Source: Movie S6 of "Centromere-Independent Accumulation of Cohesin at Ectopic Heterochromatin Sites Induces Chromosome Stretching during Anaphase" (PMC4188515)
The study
The authors use Drosophila melanogaster strains with rearranged chromosomes, in which large blocks of pericentric heterochromatin lie away from the centromere, to test whether the position of heterochromatin matters for the cohesin complex, which holds sister chromatids together, and for chromosome behaviour in mitosis.

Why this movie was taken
It shows a live dividing neuroblast in a dissected third-instar larval brain, slightly squashed between slide and coverslip. The strain carries C(2)EN, a compound second chromosome: two homologous copies share one centromere, the arms are twice the normal length, and blocks of Y-heterochromatin lie far from the centromere. DNA is labelled with the histone H2AvD-mRFP1, shown here in cyan. Other nuclei may be in view. Single panel, wide-field microscope, 100x objective, deconvolved. The printed clock (h:min:s) runs from 0 to about 19 min 56 s over 50 frames, about 24 s apart on average. No scale is given. Companion movies show wild type and other rearrangements.

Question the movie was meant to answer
How do the chromosomes look and move through division in a neuroblast carrying C(2)EN?

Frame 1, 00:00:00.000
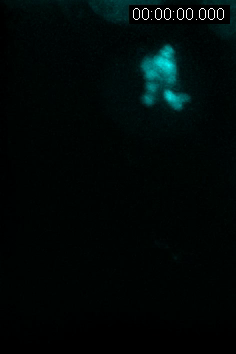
This larval brain neuroblast is already in mitosis, most likely prometaphase or metaphase. Its chromatin, reported by H2AvD-mRFP1, is packed into thick, sharply bounded bodies, unlike the fainter, diffuse signal of what are probably interphase nuclei at the field edge. Most chromosomes are massed together, while a bent or forked body and a beaded arm project from the mass on one side. With the spindle unlabelled and sister chromatids unresolved, I cannot tell whether alignment is complete, nor which body is C(2)EN.

Neuroblasts are stem cells that normally divide asymmetrically, producing another neuroblast and a smaller ganglion mother cell. Cohesin holds sister chromatids together while kinetochores attach to spindle microtubules; once the checkpoint is satisfied, separase cleaves the remaining cohesin and the sisters move to opposite poles. In ordinary chromosomes, cohesion is strongest in the heterochromatin flanking the centromere, where it resists spindle pull.

C(2)EN makes two demands on this system: its double-length arms must clear the division plane, and heterochromatin blocks lie far from the centromere. If those blocks retain cohesion, sister arms might separate late, stretch or lag in anaphase. Arm length alone could also leave trailing chromatin, so a lag would not by itself prove persistent cohesion.

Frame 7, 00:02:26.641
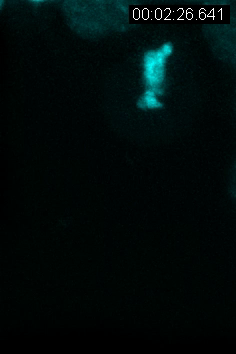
The neuroblast's chromosomes now appear as a metaphase-like bar, and a turn of the chromosome group probably explains this as well as congression does. Most of the change comes between about 25 and 49 seconds: the beaded arm disappears, the forked body comes to lie under the mass, and the group narrows by about a third while keeping its length. In that same step the cell's H2AvD signal drops by nearly a fifth, recovering by 2:26, so some chromatin probably turned or slipped out of focus for a time. Kinetochore pulling from opposite poles, helped by microtubules pushing on the arms, may also have drawn chromosomes in, but one frame interval is too coarse to show it.

For the next minute and a half the bar stays undivided, so sister sets have not visibly separated; cohesin is presumably still holding them against spindle tension. The bar is not perfectly compact: by 2:26 a knob of chromatin projects from one end, while a cluster at the other fans to both sides beyond a narrow neck. These are probably chromosome arms, which kinetochores do not hold at the equator. Some could belong to C(2)EN, but H2AvD cannot identify them.

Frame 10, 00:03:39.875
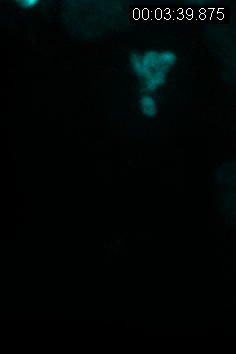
The neuroblast has not entered a recognisable anaphase; its chromosome group is most likely turning so that the bar is seen less edge-on. First the neck between the main mass and the end cluster thins. By 3:15 a chromatin arm swings out from the opposite end, and by 3:39 that end is a broad wedge, while the fanned cluster has become a compact oval joined to the rest by little or no visible chromatin. The group becomes about 60 percent wider while its length hardly changes, as expected if a disc of chromosomes tilts toward the viewer.

Long arms bending off the equator could add to the spread, and C(2)EN is a candidate. No two matching sets move apart, so sisters are not visibly separating. The oval could be one chromosome, or a few, at the edge of the group. If the bar was a plate seen edge-on, the spindle is probably swinging with it, but the spindle is unlabelled.

The group's H2AvD signal falls by roughly 40 percent, against about a fifth in a neighbouring nucleus, so much of its chromatin has probably left the focal plane rather than decondensed.

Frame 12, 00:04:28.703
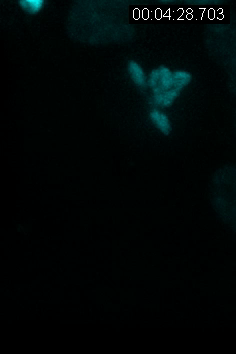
The neuroblast is still turning and spreading its chromosomes rather than separating sisters, which fits a metaphase or late prometaphase group seen partly face-on. By 4:04 the group is more than twice as wide as the earlier bar at nearly the same length, the wedge opens into a loop of chromatin with a dark interior, and a distinct rod lies on one flank. By 4:28 a narrow gap parts that rod from the mass, while the oval has lengthened into a second rod with a similar tilt. Chromosomes set around a hollow spindle axis with arms pointing outward would look like this from near the pole; a wild-type companion neuroblast also shows a hollow ring shortly before anaphase. The rods are probably single chromosomes or arms at the edge of the group; acrocentric X chromosomes would look rod-like, but H2AvD cannot name them. Out-of-focus chromatin could still join them to the mass.

The loop could instead be a long arm folding back, possibly C(2)EN, and it closes up again as the view or arms shift. The chromatin signal partly recovers, so its earlier fall was mainly focus rather than bleaching. Faint parallel strands in the remaining lobe could be sister chromatids or neighbouring arms. No paired sets move apart, so anaphase has not visibly begun.

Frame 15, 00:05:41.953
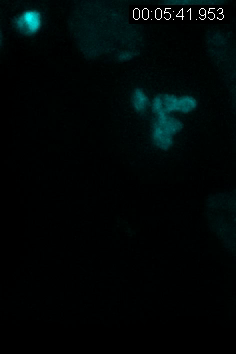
The neuroblast's unseparated chromosomes keep turning as a group, which fits a partly face-on metaphase or late prometaphase whose spindle is still moving. The group becomes nearly as broad as it is long. The rod at the end of the group closes its gap with the main mass by 5:17 and is merged with it by 5:41; overlap during the turn or kinetochore pulling could bring this about. The flank rod stays apart, turning and looking shorter; a tilt in depth explains this better than compaction in so little time. The group's overall shift is shared by neighbouring nuclei, so it is tissue drift.

On the side away from the flank rod, the wedge draws out into a thick arm, with a notch deepening beneath it. The chromatin loop reopens at 4:53, then fills in by 5:41; its return at the same place suggests a real structure, either a folded chromosome arm or the hollow centre of the chromosome group. The thick arm could be a long C(2)EN arm, though that remains a guess. With no matching sets parting, cohesin presumably still holds the sisters together.

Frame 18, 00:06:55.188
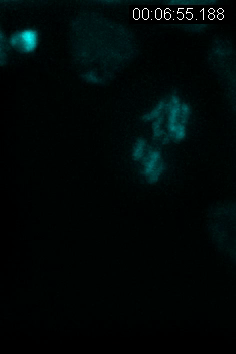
The neuroblast enters anaphase, dividing its chromosomes into two groups that lean toward opposite poles by 6:55. At 6:06 the flank rod nearly touches the mass and the loop reopens. By 6:30 the whole set has turned and thinned at one end, and by 6:55 a gap with little visible chromatin divides it. Separase has presumably begun to cleave cohesin, letting kinetochores pull sisters apart. The groups look unequal: one carries several long strands and a forked arm and about three fifths of the signal, the other mainly two or three short bodies. Arms that have not yet parted and still lie with one group, or chromatin out of focus, would explain this; whole chromosomes pulled apart before anaphase are less likely.

The groups part along an axis only about 20 degrees from the length of the bar at 2:26. A metaphase plate should lie across the division axis, so the spindle and its chromosomes have probably swung through a large angle since then, as the face-on view suggested, or the bar was never a true plate.

Chromatin in the larger group now resolves into narrow, parallel strands, probably separated chromatids or adjacent arms. C(2)EN remains unidentified.

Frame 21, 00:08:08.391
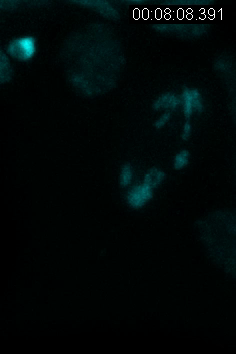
The neuroblast is clearly in anaphase: two chromosome sets move steadily apart, each with a leading poleward mass and arms trailing toward the equator. The two sets now carry nearly equal H2AvD signal, as expected if each received one sister of every chromosome. Separase has presumably cleaved most cohesin, letting kinetochores draw sister centromeres poleward.

One arm separates late. At 7:19 it runs back from one set and ends in a thick block; by 7:44 it has thinned between its segments, and by 8:08 a gap divides the block from the strand. The strand stays with its set while the block shifts the same way as the opposite set, ending about equally far from both. This suggests pull from both poles on sister arms still joined at the block, which holds about a tenth of the chromatin signal. In C(2)EN, Y-heterochromatin joins 2L to 2R partway along each double-length arm; there cohesin is lost late and the chromatin stretches (PMC8997597). The block could therefore be that heterochromatin or the unseparated arm beyond it. A long, tangled or out-of-focus arm would look similar, and stretched chromatin may be too thin to see, so neither breakage nor release of cohesion is established.

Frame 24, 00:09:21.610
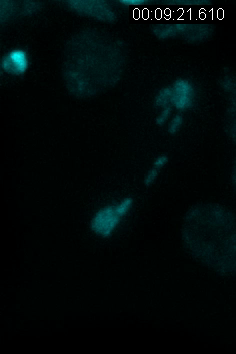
The neuroblast is advancing through anaphase, while one block of chromatin stays near the midpoint between the separating sets. The sets are about a third farther apart than at 8:08, most of the motion coming from one of them. Kinetochore pulling and spindle elongation probably both contribute. That set gathers its flanking arms, one merging into the compact mass by 9:21 and another left as a single tapered tail.

The lagging block shifts the same way as this set but falls behind it, while its gap to the opposite strand widens too, so it remains roughly equally far from both. From 8:57 it draws out along the division axis into a slender rod, and by 9:21 the rod has two nearly equal parts lying between the two sets' tails. Opposed pull on paired sister arms still joined near their ends explains this best: each part would belong to one set, linked to it by chromatin too thin to see. A single segmented arm belonging to one set, or a free fragment, is less likely but not excluded. In C(2)EN strains, long arms carrying displaced heterochromatin stretch in just this phase (PMC8997597), so C(2)EN is a strong candidate; H2AvD cannot say whether cohesin, entanglement or arm length holds the parts together.

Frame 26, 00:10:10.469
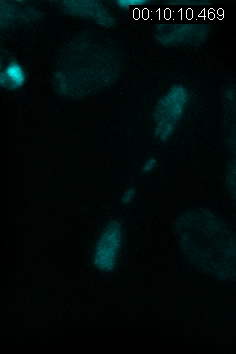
The neuroblast is finishing anaphase, and its lagging chromatin now divides between the two sets. The two parts of the slender rod move apart step by step at 9:46 and 10:10, roughly doubling their spacing, while the main sets separate by only about a tenth. Each part also closes somewhat on its nearer set, and the pair ends lined up about midway between the sets.

The parts carry similar H2AvD signal, as expected of matching sister-arm segments, each trailing its own set on chromatin too thin to see. C(2)EN is a strong candidate, though H2AvD cannot identify it. Its displaced heterochromatin lies partway along each arm and is where stretching is known to concentrate (PMC8997597), so the compact segments could be the arm ends beyond it as readily as the heterochromatin itself. Their late parting would fit residual cohesion giving way, but also DNA entanglement resolved by topoisomerase II, or simply long arms clearing last.

Meanwhile both sets draw in their trailing arms and become elongated masses, the tapered tail merging almost completely, probably through continued poleward pull and compaction.

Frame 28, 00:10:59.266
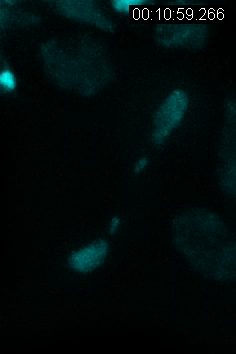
The neuroblast is in late anaphase and is clearing its lagging chromatin from the division plane. The two segments part by nearly the same step at 10:34 and 10:59, almost doubling their spacing, while the main sets separate by only about a tenth. This strengthens the reading of them as matching sister-arm ends, probably no longer held together, although a thread too thin to see could remain.

Their recovery is unequal. One segment closes much of the gap to its set, while the other keeps roughly its earlier distance. At 10:34 the set being approached sends a thin tail toward its segment, and by 10:59 it is compact with the gap smaller, as expected if faint chromatin tethers an arm being reeled in.

That set's poleward end also swings to one side and then back across, a motion the neighbouring nuclei do not share. Its spindle pole is probably rocking, though tension from the trailing arm or changing cell shape could contribute.

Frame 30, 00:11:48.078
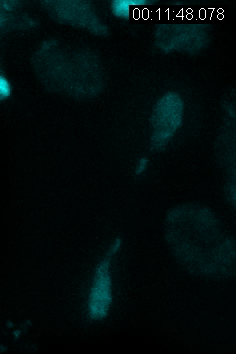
The neuroblast is still elongating in late anaphase, and one lagging segment now has a visible link to its chromosome set. That set swings nearly in line with the division axis and moves poleward, widening the distance between the main sets by roughly 15 percent. Neighbouring nuclei do not share this movement, so it belongs to the dividing cell. Spindle elongation and pole rocking could cause it; so could lengthening of the cell, since neuroblasts with trailing chromatids are known to elongate through prolonged cortical myosin activity (PMC5569077). At 11:23 the set extends a taper toward its segment, and by 11:48 a thin chromatin neck joins them. This supports the reading of the segment as the end of a trailing arm rather than a free fragment.

The set's body outruns the segment, however, so the set lengthens under probable drag. This corrects my picture at 10:59 of an arm simply being reeled in.

The opposite segment stays apart from its set, across a slightly narrower gap. The two segments keep separating, but more slowly, with no visible chromatin between them. Release of their sister arms is therefore likely, though C(2)EN is still inferred.

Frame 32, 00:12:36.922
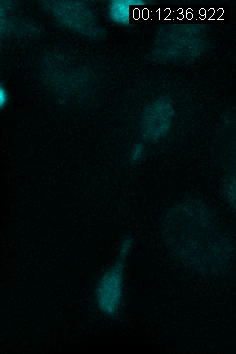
The neuroblast is probably moving from late anaphase toward telophase: its main chromosome sets have stopped separating, ending slightly closer, while the lagging arm ends keep clearing the division plane. The two arm ends move roughly 15 percent farther apart with no visible chromatin between them, so any remaining sister connection is probably gone.

Most of this clearing comes from the detached-looking segment, which follows its set poleward and ends about a third closer to the set's centre. Its set also becomes shorter and rounder, though its fading, shared by some neighbouring nuclei, suggests focus loss may exaggerate this. The segment's continued approach supports a thin chromatin tether.

The opposite segment remains joined by a narrow neck. Its set's body rounds up while the tail stays about as long, so the arm is not yet reabsorbed; drag without further spindle elongation, or slow compaction, could explain this. Both sets shift sideways in opposite directions, perhaps as the cell changes shape, but any cleavage furrow is unlabelled.

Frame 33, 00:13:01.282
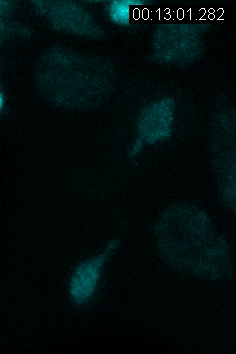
The neuroblast is in late anaphase or early telophase, and both lagging arm ends are now visibly attached to their own chromosome sets. The segment that looked detached joins its set through a short chromatin neck by 13:01. Several neighbouring nuclei also come into better focus, so an existing tether may have been revealed as the remaining gap closed. Either way, this strongly supports a trailing arm over a free fragment, and two opposed tails suit matching sister arms, with C(2)EN still only the likely source.

The opposite set swings sideways, well beyond the drift of neighbouring nuclei, while its arm tip moves only about half as far. The tail therefore pivots with little shortening, as expected if a moving spindle pole or changing cell shape carries the body and the arm follows passively. The sets stay about equally far apart, so spindle elongation seems to have paused or ended. No chromatin visibly bridges the tips, which are slightly farther apart.

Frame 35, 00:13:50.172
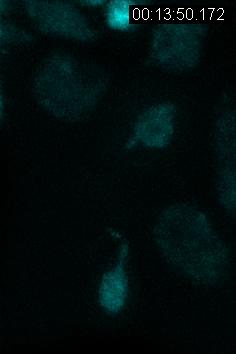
The neuroblast is probably in early telophase, and its two trailing arms now behave differently. One set rounds up and its tail shortens gradually, which suggests the arm is being folded into the compacting mass as a daughter nucleus forms; the nuclear envelope is unlabelled.

The opposite set's body swings sideways, slightly at first and mostly after 13:25, much farther than the neighbouring nuclei drift. Its arm tip moves only about half as far and the tail keeps its length, so by 13:50 the tail is thin and upright. The arm is therefore carried by its set but has not yet been taken in; a moving spindle pole or changing cell shape could swing the body. A faint, bent speck lies beyond the tip after a small gap at 13:50. It was not there at 13:25, and similar specks appeared away from the cell at 11:48, so it is probably drifting debris rather than more of the arm. The long reach of the tail suits C(2)EN without proving it. The sets stay about equally far apart, with no visible bridge.

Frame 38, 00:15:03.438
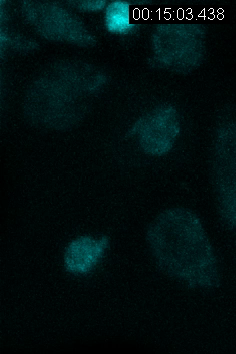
The neuroblast is in telophase, and both daughter chromosome sets are drawing their trailing arms into rounded masses that are probably becoming nuclei. The set with the longer tail becomes rounder by 14:38 while its tail shrinks to a short bump by 15:03. The arm tip stays at nearly the same level along the division axis as the body moves toward it, then both shift sideways. Folding of the arm into the mass, together with relaxation as the spindle disassembles, could produce this. The sets end about 15 percent closer together, beyond the neighbours' drift, so the arms are no longer being cleared by further separation.

The other set's tail also thins and fades, though focus may contribute. No chromatin visibly bridges the daughters, so the long arms, possibly C(2)EN, appear to have segregated despite their delay.

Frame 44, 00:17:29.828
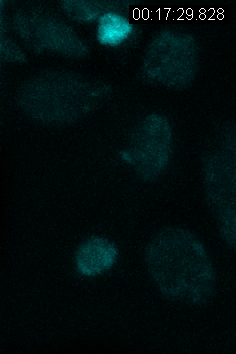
The neuroblast is in late telophase, and its daughter nuclei are reforming unequally. The set that had the longer tail takes in its last bump by about 17:05 and becomes a compact, nearly round nucleus with little growth. Its sister dims, lengthens and enlarges by roughly a sixth as its chromatin probably decondenses and the nucleus takes up protein. This difference would fit a smaller ganglion mother cell and a larger neuroblast. A faint haze, probably H2AvD outside the chromosomes or nucleus, supports this, spreading wider around the larger nucleus than around the compact one. No fate marker is present, and focus or bleaching contributes to the dimming.

The larger nucleus has not absorbed its arm. The tail I described as fading ends in a distinct knob from 16:41, almost isolated at 17:05 and joined by faint chromatin at 17:29. This is probably a still-compact arm end, perhaps from C(2)EN, left as a nuclear bud; a separate micronucleus is not established.

The daughters end roughly 15 percent closer, mainly because the compact nucleus does not share its neighbours' drift. Spindle disassembly or cell-shape change could explain this; no chromatin visibly bridges them.

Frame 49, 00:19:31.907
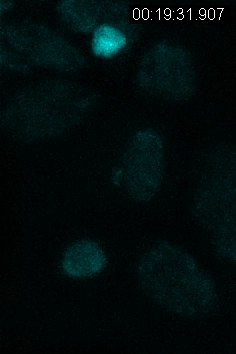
The neuroblast's daughters are settling into interphase-like nuclei, but one chromatin body remains outside the larger nucleus. The faint link seen at 17:29 dims to a narrow gap by 17:54, and the body stays alongside, thin and faint, through 19:31. It moves with that nucleus, somewhat farther than the neighbours drift, and lies within the faint haze around it, so it is probably in the same daughter cell. The gap never darkens quite to background, so a thin chromatin thread, blur from two close bodies, or a small separate micronucleus would all fit. In Drosophila neuroblasts, very late chromatin fragments rejoin the nucleus through a channel in the new envelope or else are left as micronuclei (PMC8997597). Descent from the trailing arm, and from C(2)EN, remains an inference.

The larger nucleus becomes more evenly faint and elongated, consistent with continued decondensation, though neighbours dim too. The compact nucleus becomes smoother with little growth, so the daughters remain unequal. They end roughly a tenth closer, each departing from the neighbours' drift; relaxing cell shape is a possible cause. No chromatin visibly bridges them, so most of the genome appears to have segregated despite the delayed arms.

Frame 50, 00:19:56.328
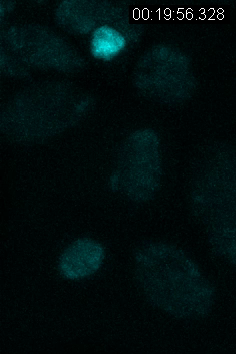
The neuroblast's daughters change little in this last interval, as expected of cells that have left mitosis and are slowly rebuilding interphase nuclei. The larger nucleus stays diffuse, consistent with decondensed chromatin. The compact one remains small and denser but becomes a tilted oval, perhaps because it turns or its cell changes shape. Both shift about as far as their neighbours, so their approach has paused.

The extra chromatin body still accompanies the larger nucleus and is slightly fainter, while the dim gap between them is unchanged. A bud joined by thin chromatin and a separate micronucleus therefore remain about equally likely, and blur could hide either answer.

Over the whole division, long arms cleared the equator late, yet no chromatin bridge remains visible between the daughters. That fits C(2)EN's long arms and displaced heterochromatin, but H2AvD alone cannot separate persistent cohesion from entanglement or arm length.

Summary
Kinetochores pull sister centromeres poleward once separase cleaves cohesin, and the arms follow. From 0:00 to about 6:30 the neuroblast moved its condensed chromosomes without separating sisters: they formed a bar by 0:49, then from about 3:15 spread into loops and rods, most likely because the group turned partly face-on. Anaphase began near 6:55, along an axis only about 20 degrees from the earlier bar, so the spindle probably swung beforehand. A thick block stayed midway between the sets, drew out into a two-part rod by 9:21, and its similar parts moved apart from 9:46, each toward its nearer set. Main-set separation stopped by about 12:36. Visible necks joined the arm ends to their sets by 11:48 and 13:01, so they were probably trailing sister arms. Both tails shortened in telophase. By 17:29 one daughter nucleus was compact and the other larger and more diffuse, probably decondensing. At 19:56 a small chromatin body still lay beside the larger nucleus, but no visible chromatin bridged the daughters.

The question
The movie answers this partly. Before anaphase the chromosomes form a bar that turns and spreads. In anaphase two sets with nearly equal signal move poleward (8:08), but one pair of long arms trails, thins, and parts between about 9:46 and 10:59, some three to four minutes after anaphase begins. In the wild-type companion, the sets are apart and clear of the equator within about a minute of anaphase onset, so this lag is not the normal course. Other work shows why C(2)EN should behave so: its Y-heterochromatin, partway along each double-length arm, gathers cohesin, loses it late and stretches, probably because weak spindle tension there delays DNA untangling (PMC8997597). H2AvD in this one cell cannot identify C(2)EN or separate late cohesion from entanglement or arm length.

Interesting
First, chromatin beside the larger nucleus (16:41 to 19:56) may be a bud or micronucleus left by the late arm. I am confident it is there, but unsure of its origin or connection. Nuclear-envelope imaging in three dimensions, with DNA FISH for second-chromosome and Y satellites, would test this.

Second, dense arm ends seem to follow their sets on chromatin too thin to see (9:21 to 13:01), which would mean stretched links keep late arms from being lost. I am fairly confident, since necks appear later, though focus may have revealed them. The stretch may lie at the heterochromatin, with the dense end being the arm beyond it; FISH would tell. Brighter DNA labelling and laser cutting of the gap could test the link, and cleavable cohesin or topoisomerase II inhibition would probe what delays the ends.

Third, the sets swing and move farther apart as the arms clear (10:34 to 13:50), then the daughters draw closer. Neuroblasts with trailing chromatids are known to elongate through prolonged cortical myosin activity, which helps clear the arms (PMC5569077). The motion here is clear, its cause uncertain; tubulin and myosin markers, compared with wild type, would help.

